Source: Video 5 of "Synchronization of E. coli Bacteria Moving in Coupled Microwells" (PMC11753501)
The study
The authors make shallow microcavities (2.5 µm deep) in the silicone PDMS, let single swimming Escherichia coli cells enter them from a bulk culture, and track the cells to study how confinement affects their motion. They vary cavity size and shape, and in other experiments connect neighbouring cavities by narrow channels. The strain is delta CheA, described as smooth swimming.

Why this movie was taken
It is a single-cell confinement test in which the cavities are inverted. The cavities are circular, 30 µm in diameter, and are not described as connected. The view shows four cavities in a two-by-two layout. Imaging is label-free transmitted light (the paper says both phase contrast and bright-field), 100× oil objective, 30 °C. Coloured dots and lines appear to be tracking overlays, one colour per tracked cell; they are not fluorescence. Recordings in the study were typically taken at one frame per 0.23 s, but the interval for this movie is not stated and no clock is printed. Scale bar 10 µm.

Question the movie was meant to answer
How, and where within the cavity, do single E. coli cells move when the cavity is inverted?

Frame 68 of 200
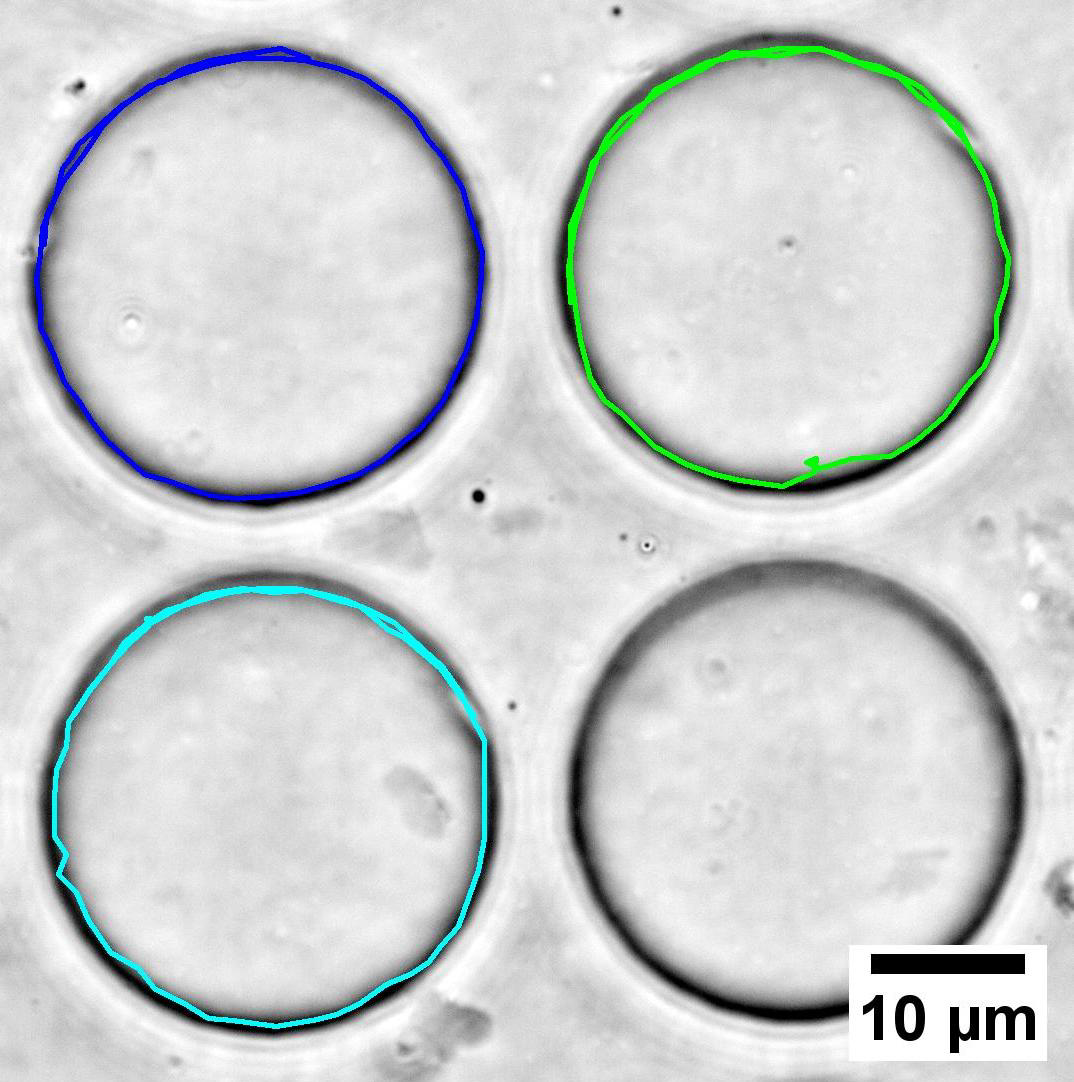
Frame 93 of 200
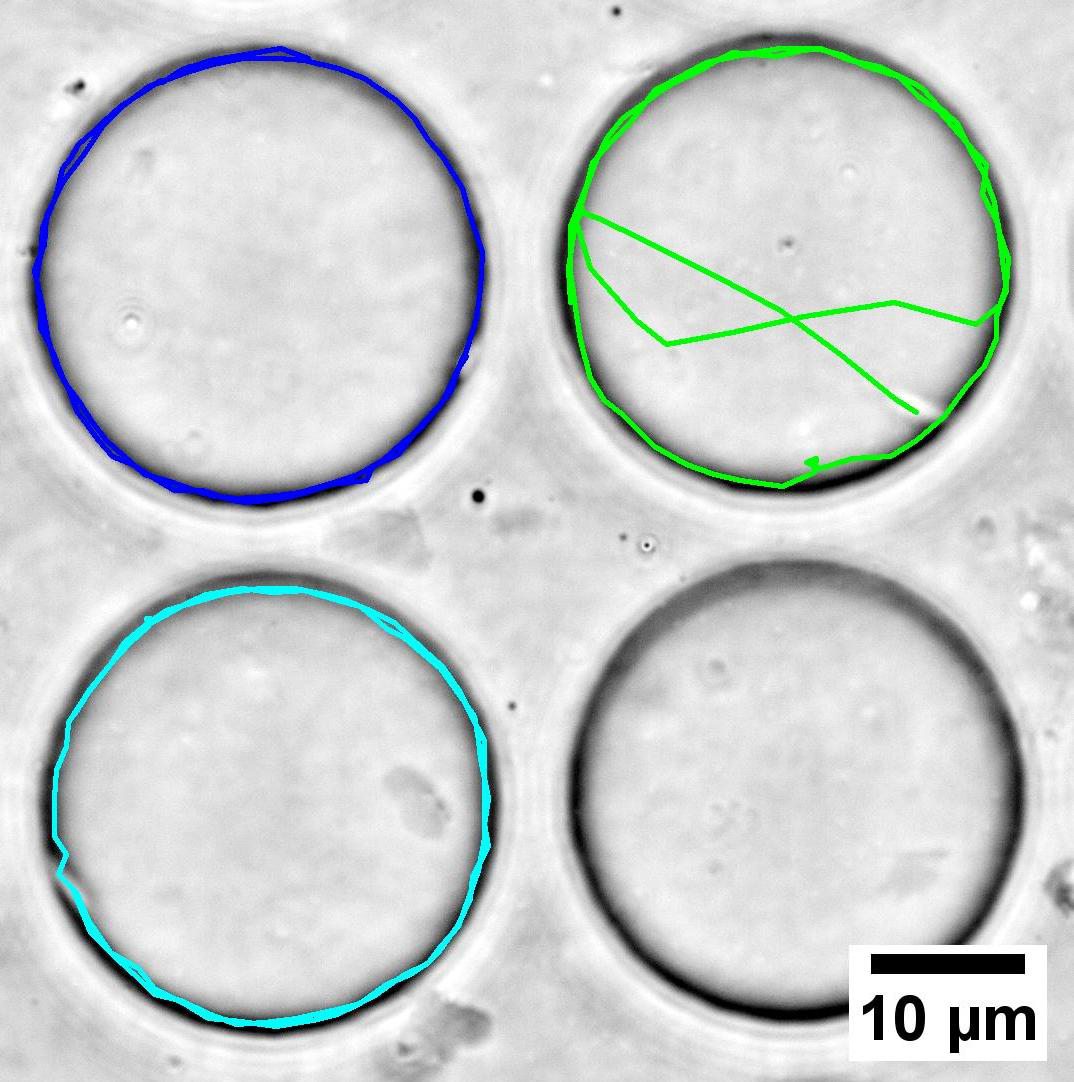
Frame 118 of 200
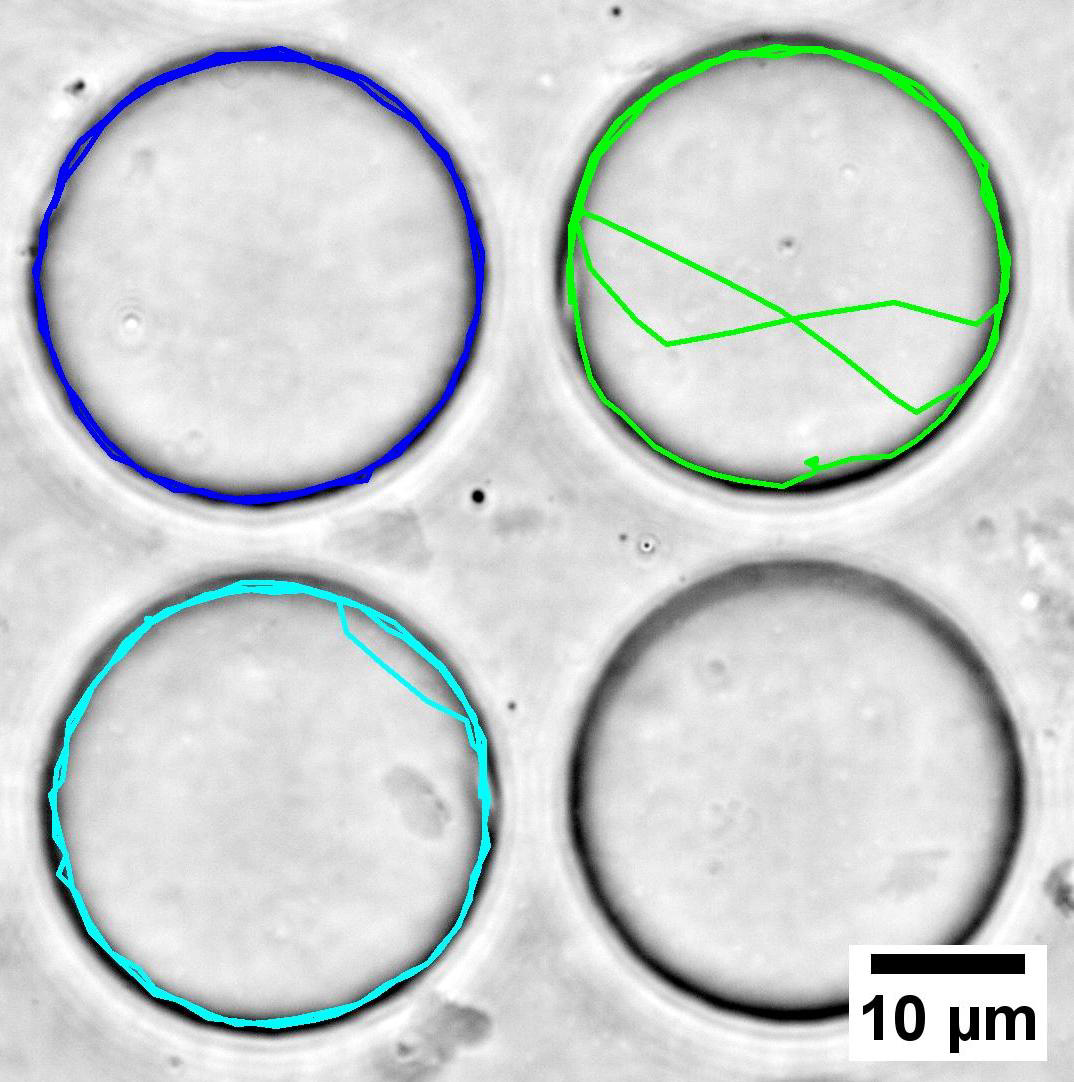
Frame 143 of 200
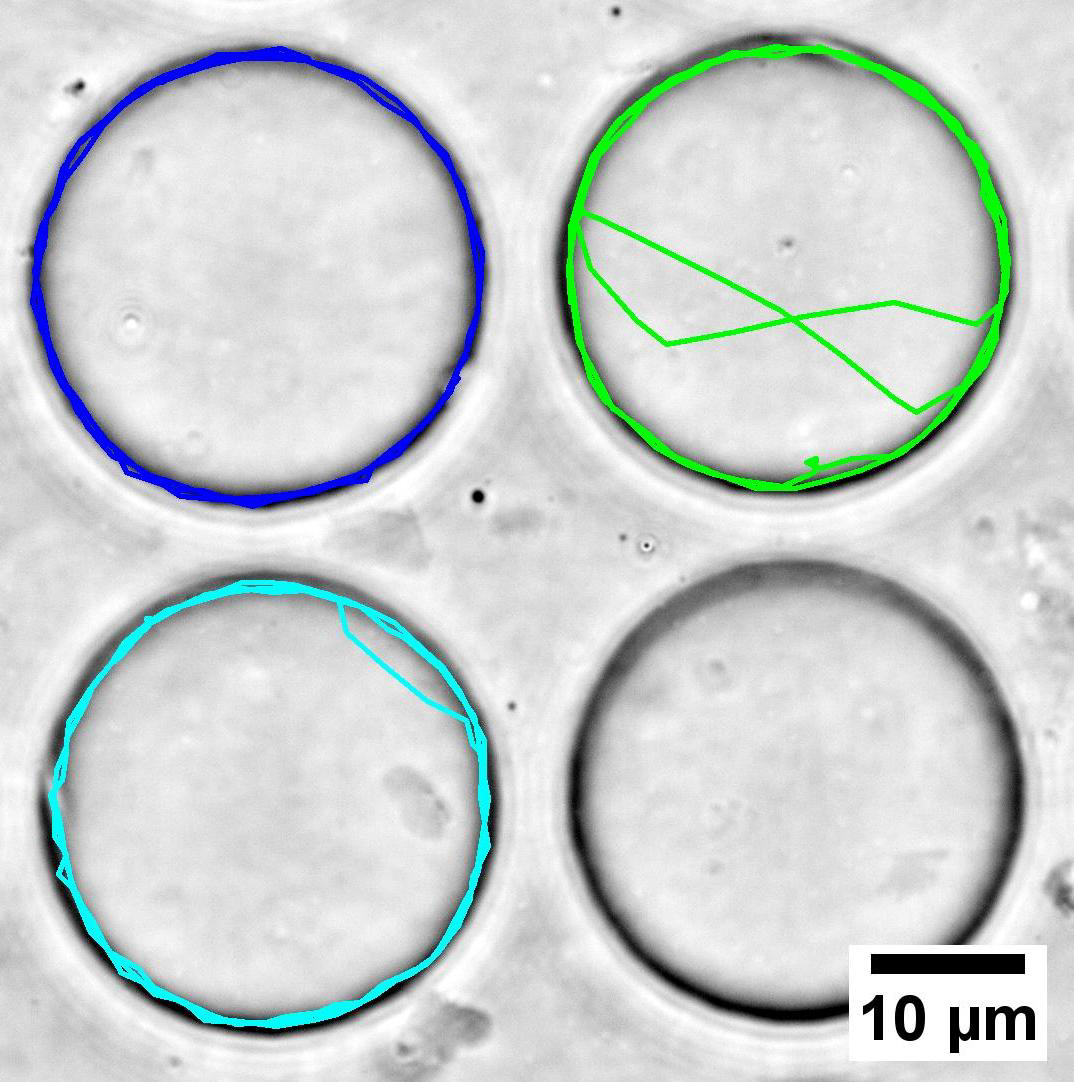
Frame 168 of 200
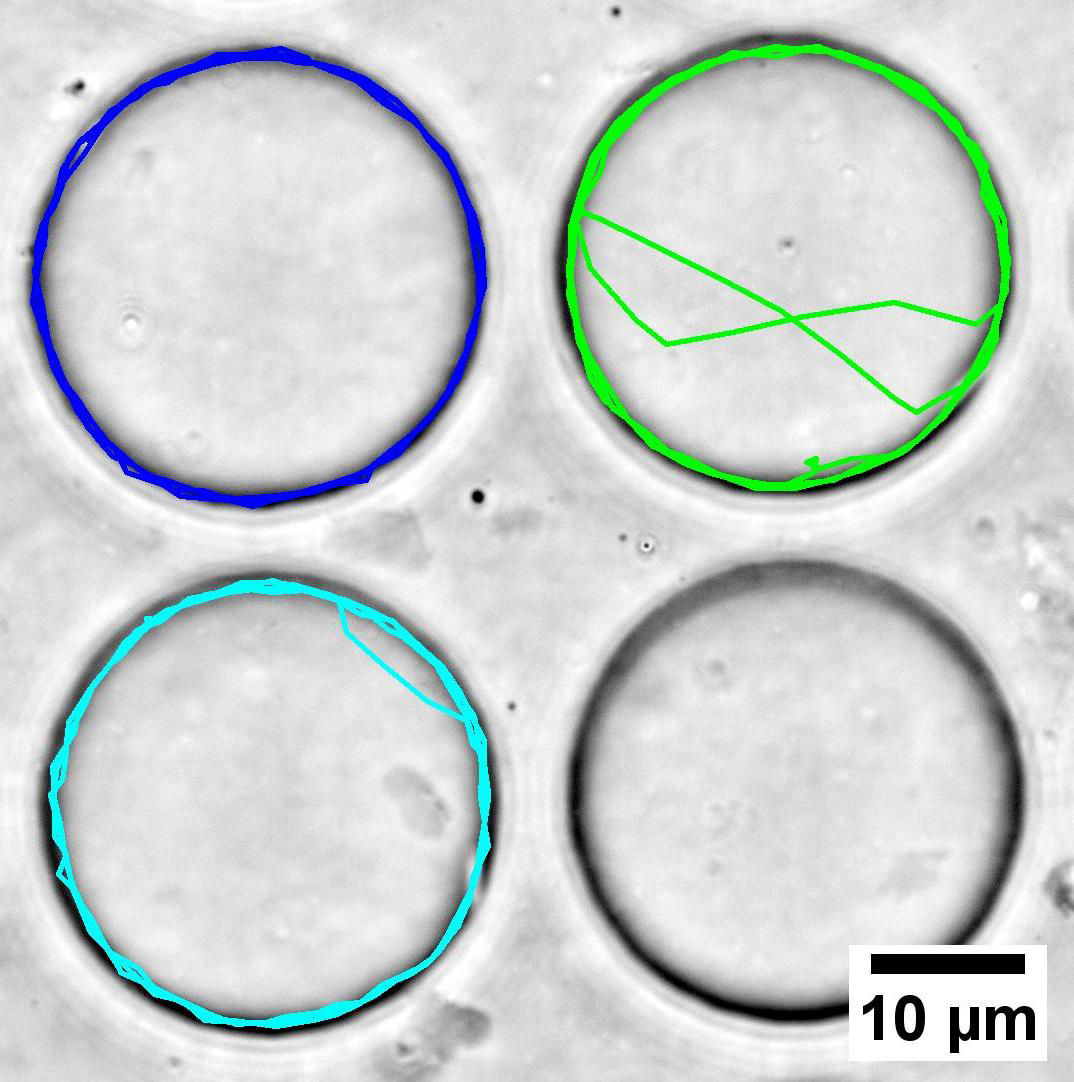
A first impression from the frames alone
Interior curvature appears to flip sign between the two crossings, matching the rim direction before and after. Seen: on the first crossing (about 75-79) the path bends gently left, by roughly 25 degrees and mostly at one track vertex. On the return (about 87-93) it bends gently right, by roughly 10 degrees. Before the escape the cell circles clockwise, with the wall on its left; afterwards it circles counterclockwise, with the wall on its right. In both phases the gentle bend is therefore toward the side on which the wall lies during circling. Established: near a solid surface, counter-rotation of body and bundle gives a turn whose sign, in a fixed view, depends on whether the cell runs along floor or roof. Inference: the cell may have swapped horizontal surface during the abrupt turn or wall halt (79-86), and that swap could account for the flipped curvature, the reversed circling and the new rim speed together. The notes attributed the new direction mainly to contact angle and did not compare the two crossings. The bends are small and rest on few points.

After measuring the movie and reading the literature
Path bends are too small to mean anything
A bacterium crossed its chamber twice, bending slightly left and then slightly right, but both bends fit within ordinary random turning, and another movie from the study breaks the proposed link with circling direction.

The first reader saw a smooth-swimming E. coli leave its cavity rim, cross twice and come back circling the other way. It noted that the path bent left, then right, each time toward the side where the wall lay during circling, and proposed a swap between floor and roof. What cannot be tested here comes first: height was not measured, defocus is not calibrated, the frame interval is not given, and one cell did this once.

The events are real: clockwise laps, escape at 74-75, a sharp turn at 79, a wall halt, a return from 87, then faster counterclockwise laps. The bends are smaller than reported. With the overlay masked, the first crossing turns left by about 5.7 degrees, not 25; the overlay point in frame 75 sits on the wall end of a long streak. The second turns right by about 7 degrees, in steps of +1.5, +7.7 and -2.5, a mean of 2.2 +- 3.0 per frame.

Rod fits are accurate to about 0.1 degree, so the net signs differ, but swimming cells wander. Turn-to-turn scatter in Video 6 is 10.9 degrees per frame, and rotational diffusion predicts about 9.5 (using an assumed 0.23 s). Both bends, 2 of 2, are below that.

The optical evidence is mixed. The cell looks similar in the middle of both crossings. Against this, it is dimmer just after the sharp turn, and its rim image differs slightly after the reversal (inner halo -1.46 +- 0.25). Much of that shift had already occurred between two clockwise laps (-1.28 +- 0.26), though -0.84 +- 0.38 remains. A small height change is possible; a full swap is not shown. The implied radii, 52-101 um, are also gentler than the roughly 10 um typical of surface circling.

The rule fails where interior curvature is strong. In Video 6, 32 of 32 interior turns and 51 of 52 rim steps are clockwise, with the wall on the left. The authors describe this pairing, and Fig S11 plots interior loops with wall following.

The best account is two nearly straight runs with random turning, followed by oblique contact with the lower-right wall that fits counterclockwise deflection. That last step is inferred from one event. The paper mentions rare counterclockwise circling, not this reversal.

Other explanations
1. Floor-roof swap flips curvature and rim direction (about 6%). For: opposite net signs; small rim change; dimmer frame 80; complex short images in 79 and 87 that could be out-of-plane turns. Against: similar mid-crossing profiles; radii of 52-101 um against a peak near 10 um for surface swimmers in PMC13078776 and about 5 um in Video 6; Video 6 shows the opposite pairing. Large height differences are visible in this imaging (an out-of-focus cell in Video 6 reads -45 to -86 where strongest), but its height is unknown. Methods mention no second close surface; the inverted mounting is not drawn.

2. Weak real curvature on crossing 1 only, from one nearby surface, without a swap (about 9%). For: steady left turn. Against: below turning noise, one crossing.

3. Purely a tracking artefact (about 5%). For: the 25 deg value comes from a misplaced track point; a line crosses the cell in frame 90. Against: small opposite net turns remain after refitting.

Separate question, not decidable: the abrupt turn (79) or wall escape (87) could be a reversal without motor switching, as described for delta-cheY cells in PMC7326100. Flagella are not visible.

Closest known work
Nearest: PMC11753501 (source, opened): clockwise interior spirals with clockwise wall following; rare counterclockwise circling. Differs: no curvature-sign analysis of this cell.

PMC13078776 (opened, passages): E. coli near a floor circle clockwise seen from the liquid side (peak radius about 10 um) and follow right-hand sidewalls; Dr = 0.062 rad2/s. Same: surface curvature linked to wall side. Differs: much tighter curvature, one surface, no swap.

PMC4438609 (opened, passages): simulation in which surface slip sets circling direction. Differs: no cavity and no swap.

PMC7326100 (opened, passages): delta-cheY E. coli reverse without motor switching after being stopped. Same: abrupt turns in non-tumbling cells. Differs: swarm/film setting.

PMC7214458 was seen as a search abstract only.

Left as new: nothing established; only an undescribed reversal of circling in 1 cell.

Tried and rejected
Within-body curvature fits changed sign from frame to frame within a crossing (+1.11, -1.70, -0.31 on crossing 1) and were not used. The cyan cell's detour (112-115) is too short a chord. Appearance of different cells in different cavities was not compared, since rim position and masks differ. Lap-to-lap controls on blue and cyan were mostly stable, except one cyan pair (inner +1.66 +- 1.18, outer -1.52 +- 0.33), which shows that such shifts can occur without any reversal.

